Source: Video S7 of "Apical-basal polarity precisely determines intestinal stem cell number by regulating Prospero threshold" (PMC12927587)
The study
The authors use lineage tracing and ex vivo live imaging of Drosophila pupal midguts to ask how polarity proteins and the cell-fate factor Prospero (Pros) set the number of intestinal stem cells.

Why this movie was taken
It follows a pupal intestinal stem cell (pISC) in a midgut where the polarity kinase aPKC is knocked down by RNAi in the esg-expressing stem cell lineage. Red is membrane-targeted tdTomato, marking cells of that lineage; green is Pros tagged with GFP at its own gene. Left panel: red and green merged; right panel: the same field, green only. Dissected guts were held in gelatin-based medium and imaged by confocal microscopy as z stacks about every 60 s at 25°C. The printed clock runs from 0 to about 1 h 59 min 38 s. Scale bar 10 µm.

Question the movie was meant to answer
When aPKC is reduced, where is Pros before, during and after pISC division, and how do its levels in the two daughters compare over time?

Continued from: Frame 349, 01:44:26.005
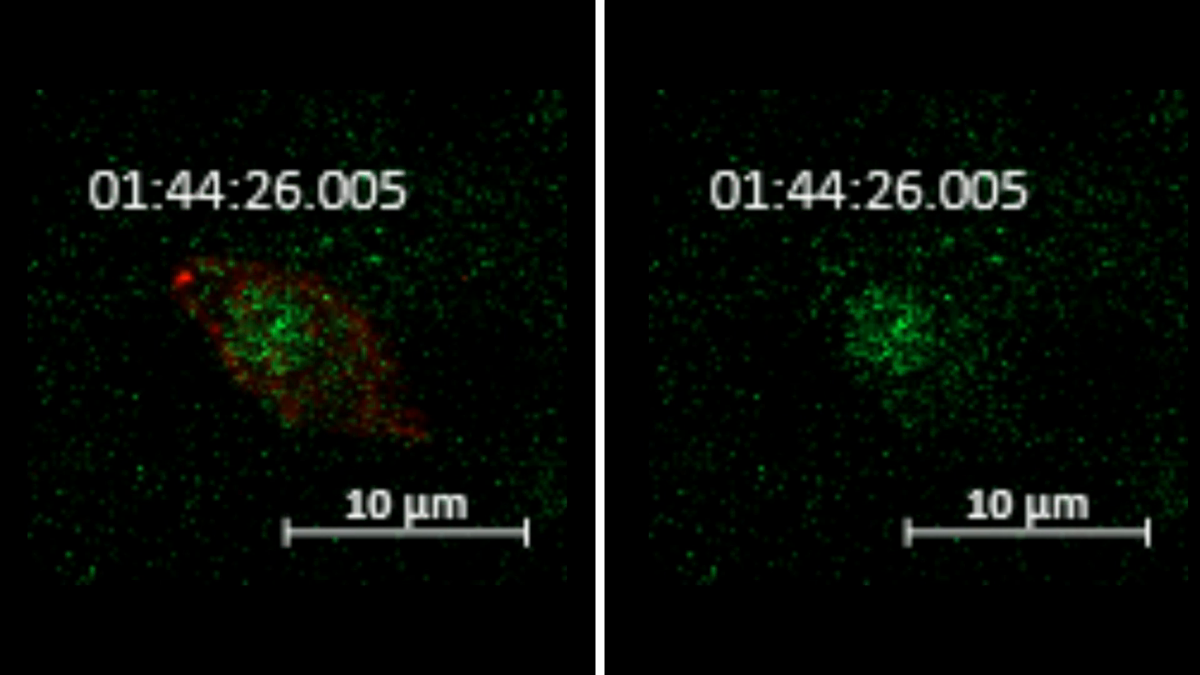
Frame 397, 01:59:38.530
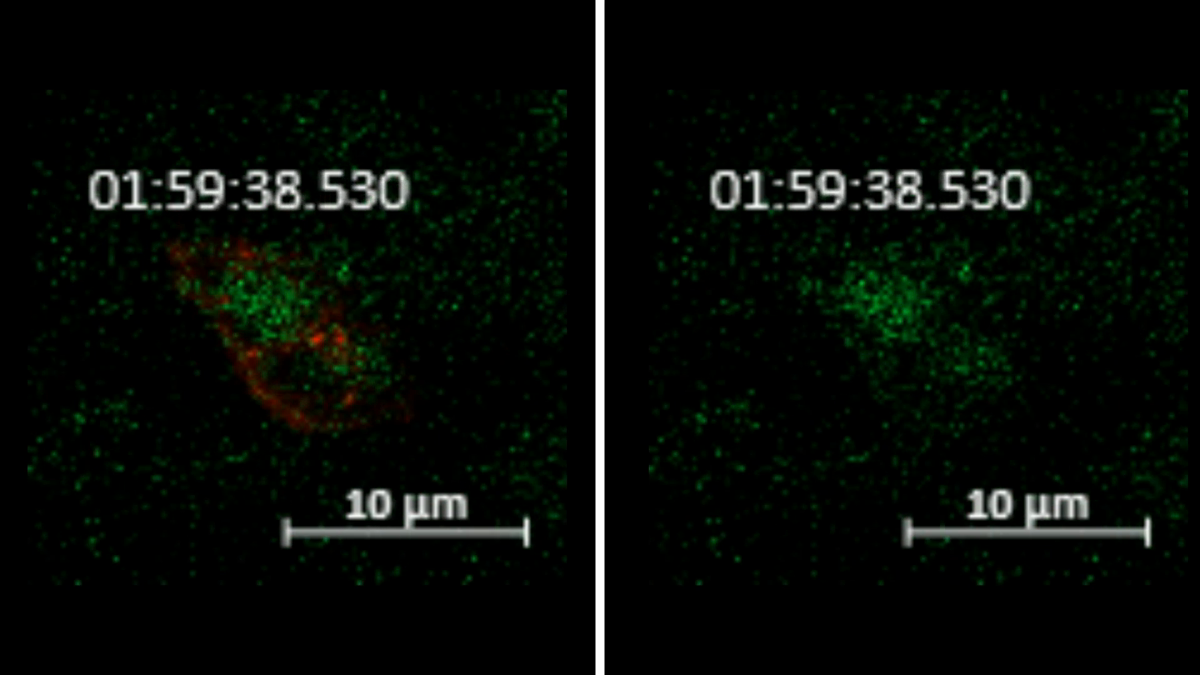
The sister's Prospero pool has come back into view, so she had not lost Prospero when one pool dominated at 104 min. Pros-GFP stretches along the pair's long axis by about 48–52 min past the hour, and from 56 min it splits into two patches with bright tdTomato puncta between them. The daughters have probably slid or rotated out of overlap again, with endosomes or membrane gathered at their contact. The process-bearing daughter's patch is now about twice as dense as the sister's. The sister's lies to one side of a zone about 2–3 µm wide that is poor in both markers and rimmed by membrane; if that zone is her nucleus, her nuclear Prospero is low, but it could also be a vacuole or cytoplasm.

The sister's tapered end becomes blunt and her free side rounds up, while her neighbour keeps a pointed corner, so tension or protrusion at her end was temporary.

About 105 minutes after the probable division, Prospero is present in both daughters and probably unequal. The pair holds about two and a half times the Pros-GFP of the undivided cell, all of it gained by about 60 min and held level since, while tdTomato bleached to about a fifth. That fits shared but uneven Prospero under reduced aPKC, but one faint cell pair cannot prove the cause or show either daughter's final fate.

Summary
A pupal intestinal stem cell can use division to distribute the fate factor Prospero, whose persistence favours enteroendocrine fate. Here, with aPKC reduced, the rounded pISC stayed undivided until about 13 min, pushing out a 2 µm bleb at 2 min and retracting it by 5 min. Pros-GFP formed a faint cortical ring with no lasting crescent. At 14–15 min the cell probably entered anaphase and cytokinesis as cytoplasm moved into a new lobe, and the round body kept more Pros-GFP than the lobe through 19 min. By 25 min tdTomato-rich membrane partitioned two similar-sized daughters, although abscission was not resolved. Prospero gathered first in the probable nucleus of the daughter formed from the round body and was in both by 32–38 min. Total Pros-GFP rose about 2.5-fold from the undivided cell to about 60 min, then stayed level while tdTomato bleached. The daughters appeared to slide over each other, so their pools blended at 40 min, separated by 55–60 min, blended again around 94–102 min and were both visible at the end.

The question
The movie answers much of this. Before division (0–13 min) Prospero is faint and spread around the cortex; one side is slightly brighter at 5–7 min, but not later. In other pupal midguts Pros-GFP is basal in dividing pISCs (PMC10701448), and another movie of this paper, probably a control, shows a crescent held for at least nine minutes and passed to one daughter. During division (14–19 min) the body carries about 2.5–6 times the lobe's Pros-GFP against a twofold tdTomato difference, so inheritance was probably unequal, though focus inflates the ratio. Afterwards both nuclei gain Prospero. The richer pool lies on the same side in almost every resolved minute: about 1.8–2-fold at 28–30 min, 1.3-fold at 36–38, 1.4-fold at 50–60, 1.6-fold through most of 62–91 and twofold at 117–119. That daughter is probably the same one throughout, although overlap at 40–50 min breaks the track. Prospero is thus shared but uneven; one faint pair cannot show that aPKC loss caused it.

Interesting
1. Prospero in the pair kept rising for about 45 min after division, then stopped. New synthesis in both daughters, and not only inheritance, may decide which cell passes a fate threshold. I am confident in the rise and unsure of its source. Photoconverting Pros at mitosis, then following old and new protein in each nucleus, would test this.

2. The richer daughter came from the round body that already held more cortical Prospero, so a weak bias may survive reduced aPKC, through residual kinase or another cue. Confidence is low to moderate, because the lobe was near background and tdTomato was dimmer there too. Full-depth sums of Pros-GFP in many divisions, with aPKC levels measured, would test it. The blebs need no aPKC explanation: the probable control pISC also blebs before and during division.

3. The pair lost one tapered process by 47 min while another, first seen at 45–46 min on the opposite flank, shortened at 52–54 min and regrew from about 56 min, lasting at least 15 min. The daughters may be probing for neighbours or matrix. Confidence in the processes is high, in their function low. Actin and integrin imaging, then laser-cutting a process, would test whether it pulls.

